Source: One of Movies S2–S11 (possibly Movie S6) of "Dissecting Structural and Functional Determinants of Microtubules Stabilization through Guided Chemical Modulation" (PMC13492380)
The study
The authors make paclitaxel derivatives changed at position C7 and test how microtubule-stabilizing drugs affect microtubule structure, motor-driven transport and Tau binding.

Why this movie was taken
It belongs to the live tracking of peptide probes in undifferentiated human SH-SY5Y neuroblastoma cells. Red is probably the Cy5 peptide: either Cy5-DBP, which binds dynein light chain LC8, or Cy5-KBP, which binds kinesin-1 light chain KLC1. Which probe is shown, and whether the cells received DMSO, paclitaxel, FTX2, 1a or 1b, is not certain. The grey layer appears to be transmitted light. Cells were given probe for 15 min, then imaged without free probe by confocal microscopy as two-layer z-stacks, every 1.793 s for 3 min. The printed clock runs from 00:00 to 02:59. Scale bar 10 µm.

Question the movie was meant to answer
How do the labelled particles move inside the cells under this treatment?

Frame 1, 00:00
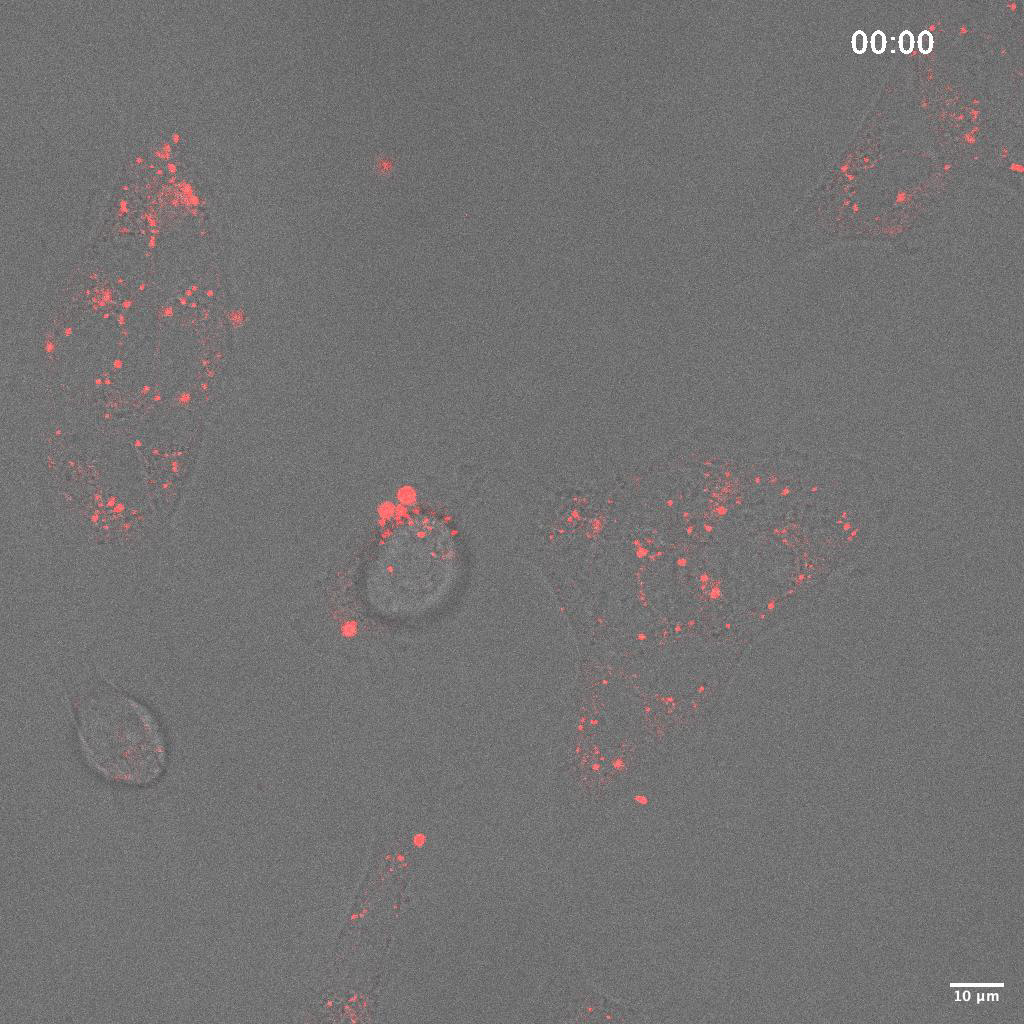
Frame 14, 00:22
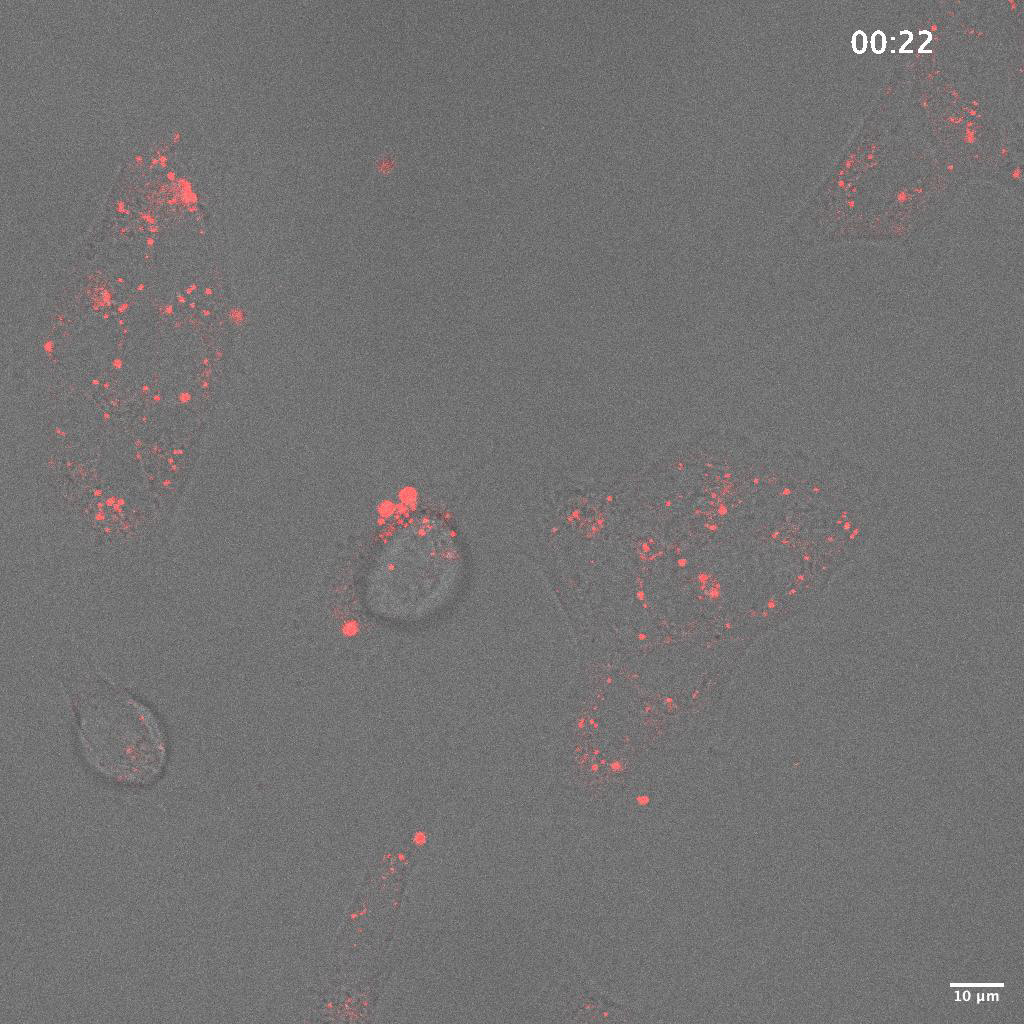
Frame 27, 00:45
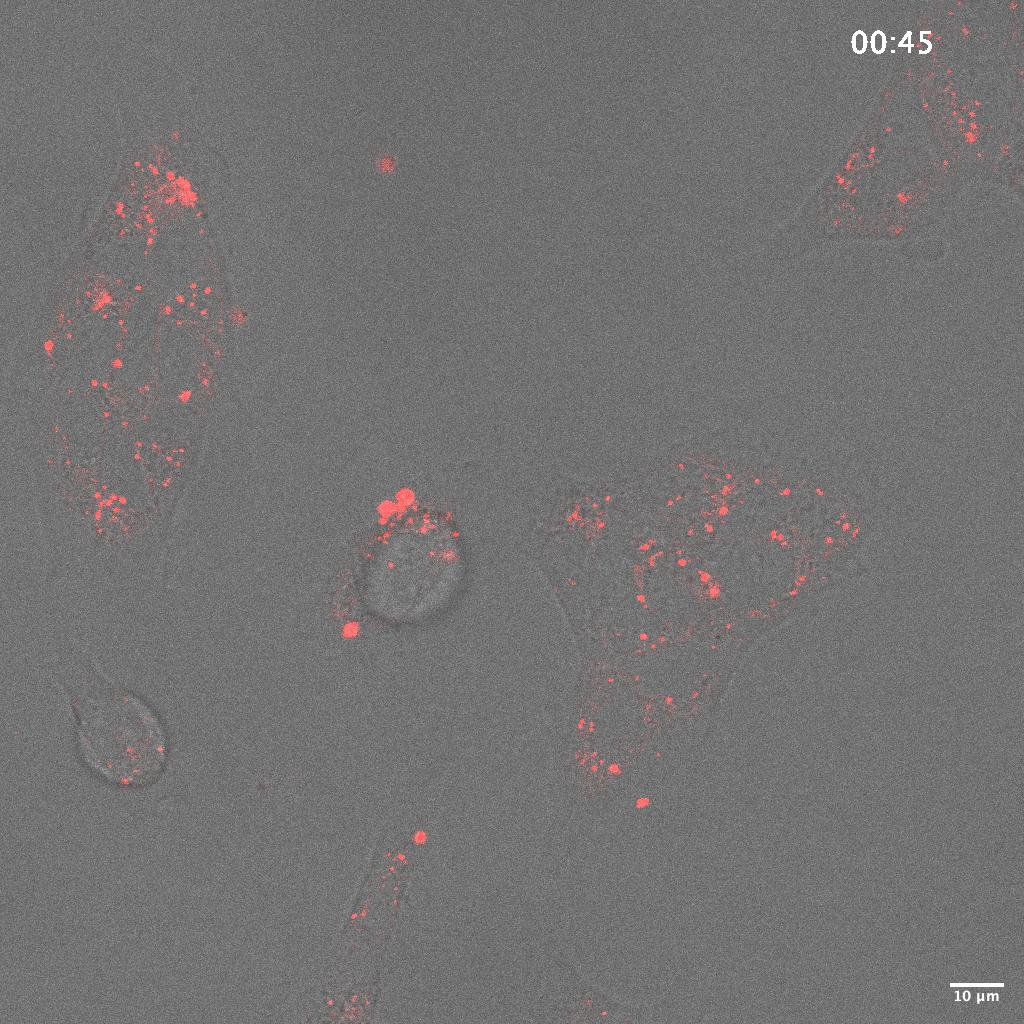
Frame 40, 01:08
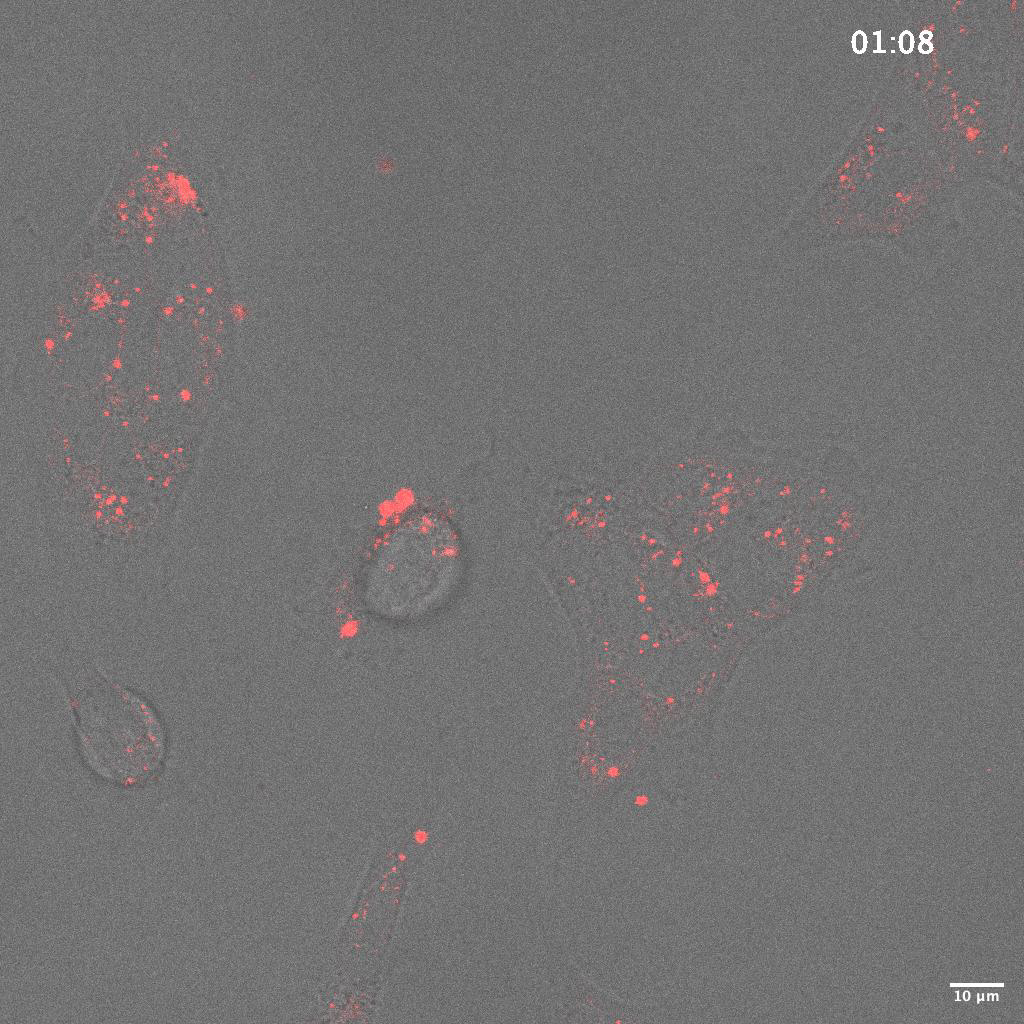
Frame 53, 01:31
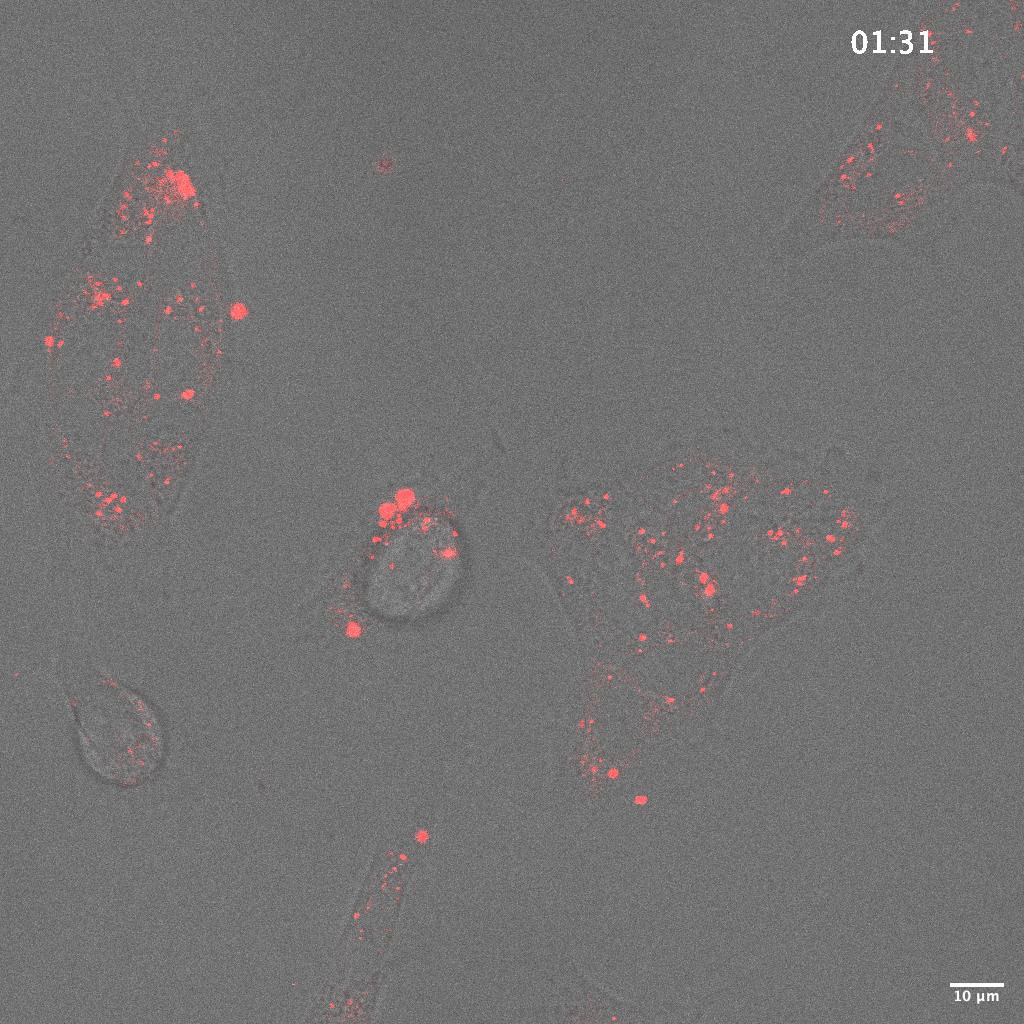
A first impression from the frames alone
A crowded probe-bearing cluster moves about 4 µm as a unit while its bright core enlarges. Frames: the cluster starts as an irregular group of puncta in a halo and ends as a larger, brighter core nearer the tip. It stays together for three minutes. Its average speed, near 0.02 µm/s, is far below typical motor runs. The blurred spot outside the cells dims over the same period, so a general gain in brightness is unlikely. Inference: a vesicle pool gathered around a centrosome or recycling compartment may be moving with its organizer, for example as the centrosome repositions beside the nucleus, while it recruits or fuses vesicles. That would be transport of the hub rather than of single cargoes, and per-particle tracking would count it as slow transport. Caveat: display saturation or a depth change can also enlarge the core, and only one particle was seen reaching its edge.

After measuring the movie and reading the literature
A slowly drifting vesicle hub, not clearly growing
In one cell, a dense patch of fluorescent spots slides about 4 micrometres in three minutes and looks bigger at the end, but part of the slide is shared with the cell and part of the growth can be explained by neighbours gathering in and a change of focus.

What cannot be tested comes first: there is no centrosome, nuclear or organelle marker, no full-depth stack and no unsaturated signal. The cause of the movement and true growth therefore stay open, and everything below concerns one hub in one cell.

The movie shows human neuroblastoma cells with puncta carrying a Cy5 motor-binding peptide. The opened files fit an alphabetical order that makes it S6, the dynein-light-chain probe with compound 1b (inferred).

The observation is real. A dense patch near the narrow end of one cell moves 3.9 µm in three minutes, about 0.022 µm/s, along a nearly straight path. Its trailing edge advances 3.1 µm at moderate thresholds, so it translates. A blob outside the cells moves only about 0.3 µm, excluding stage drift. Bright area rises from 21 to 38 µm² and display intensity by half.

The interpretation is weaker. The cell's lower half shifts about 1 µm the same way, and noisy transmitted-light texture at the hub about 2 µm. Only 2-3 µm belongs to the hub. Growth has mixed causes. One punctum plainly joins at frames 8-18, the only clear event. Apex signal outside the hub falls by nearly what the hub gains, leaving the apex total almost unchanged. Some of that loss is not recruitment: a tip punctum fades in place, and an edge blob brightens then vanishes. Late on, the hub gains about twice what its visible surroundings lose, so some material came from unseen depth or below the display threshold. Up to 31% of core pixels are clipped.

Among bright clusters, both the motion and the gain occur in 1 of 4 here and 0 of 13 in three other cell movies. A dimmer cluster in the presumed DMSO movie also shows both, near the image edge and under rising background. The effect cannot be tied to the drug.

The source text reports averaged track displacement and velocity with 1-1.5 µm spot detection and mentions no hubs; Figure 3's image and Table S1 could not be seen. A side finding: the presumed DMSO movie drifts about 3.6 µm, and no correction is described in the passages read.

The nearest known work describes perinuclear vesicle clouds as relatively immobile; organelles moving with their organizer are known in egg extract and T cells. This is a modest single-cell case of a known kind.

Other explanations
1. Hub rides a repositioning centrosome/MTOC (reader's view), about 0.25 as a contributor; untested. For: persistent, directed, moves farther than surrounding granules. Against: grey texture at the hub and below it moves about half as far the same way; stabilized microtubules need not converge on one centrosome (established knowledge).
2. Focus or tilt: about 0.2 as the whole cause of growth, below 0.05 for motion. For: fading tip punctum, flashing edge blob, two z-layers, sharper leading edge late (threshold 40-100 width 13 px to 4 px). Against: steady motion of both edges; puncta compactness steady in the rest of this cell and the right cell (0.38-0.43, 0.37-0.39), though it varied in the apex itself (0.31-0.38).
3. Recruitment or fusion as main cause of growth: about 0.25. For: 1 joining event, opposite trends. Against: only 1 event, flat apex total, clipping, fading in place. Fusion cannot be told from packing.
4. Stage drift: excluded here; present in the DMSO movie by inferred order (-3.57 µm).
5. General brightness gain: excluded, most other regions stay flat or fall; the small bright midround region was the mis-scaled box of a check and is discarded.
6. Whole-cell movement alone: below 0.1; the hub moves 3-4 times as far as the lower half, but only about twice the grey texture at its own place.

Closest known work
Nearest, PMC4930482 (opened): most endosomes and TGN vesicles sit in a perinuclear cloud of restricted motion, with a mobile periphery. Same: dense cloud with outlying vesicles, 5 min time scale. Differs: cloud called relatively immobile. Left as new: one cloud, in one cell, translating 2-3 µm relative to its cell in 3 min.
PMC7759381 (opened): MTOCs, ER, acidic organelles and F-actin move together in frog egg extract, networks at up to 7 µm/min. Differs: egg extract, with markers.
PMC8790036 (opened): MTOC and CD63 secretory lysosomes/MVB translocate to the T-cell synapse. Same kind of hub relocation; differs: stimulated T cells, markers.
PMC3149597 (abstract only): centrosome moves to the synapse and secretory lysosomes are delivered there.
PMC3447934 (abstract only): paclitaxel slows directed motion of EGFR endosomes; single cargoes.
No paper found in the searches made reports hub drift with an LC8-binding probe or 1b.

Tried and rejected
A first search box cut off the upper hub and control boxes were mis-scaled; redone in a check. Repeated or spliced frames: none found, frame differences constant at 10.2-10.3. Stage drift rejected by the isolated blob. General brightness gain rejected. Whole-field focus shift rejected by steady puncta compactness away from the apex; local axial change stays open. Growth-only centroid shift rejected by the trailing edge at thresholds 40-80. Nuclear movement could not be settled; grey matching near its noise floor. In the DMSO file clusters first seemed to move about 4.5 µm, mostly field drift of 3.6 µm. My first statement that the combination of motion and gain was absent elsewhere was too strong: one dimmer peak in the DMSO movie shows it.

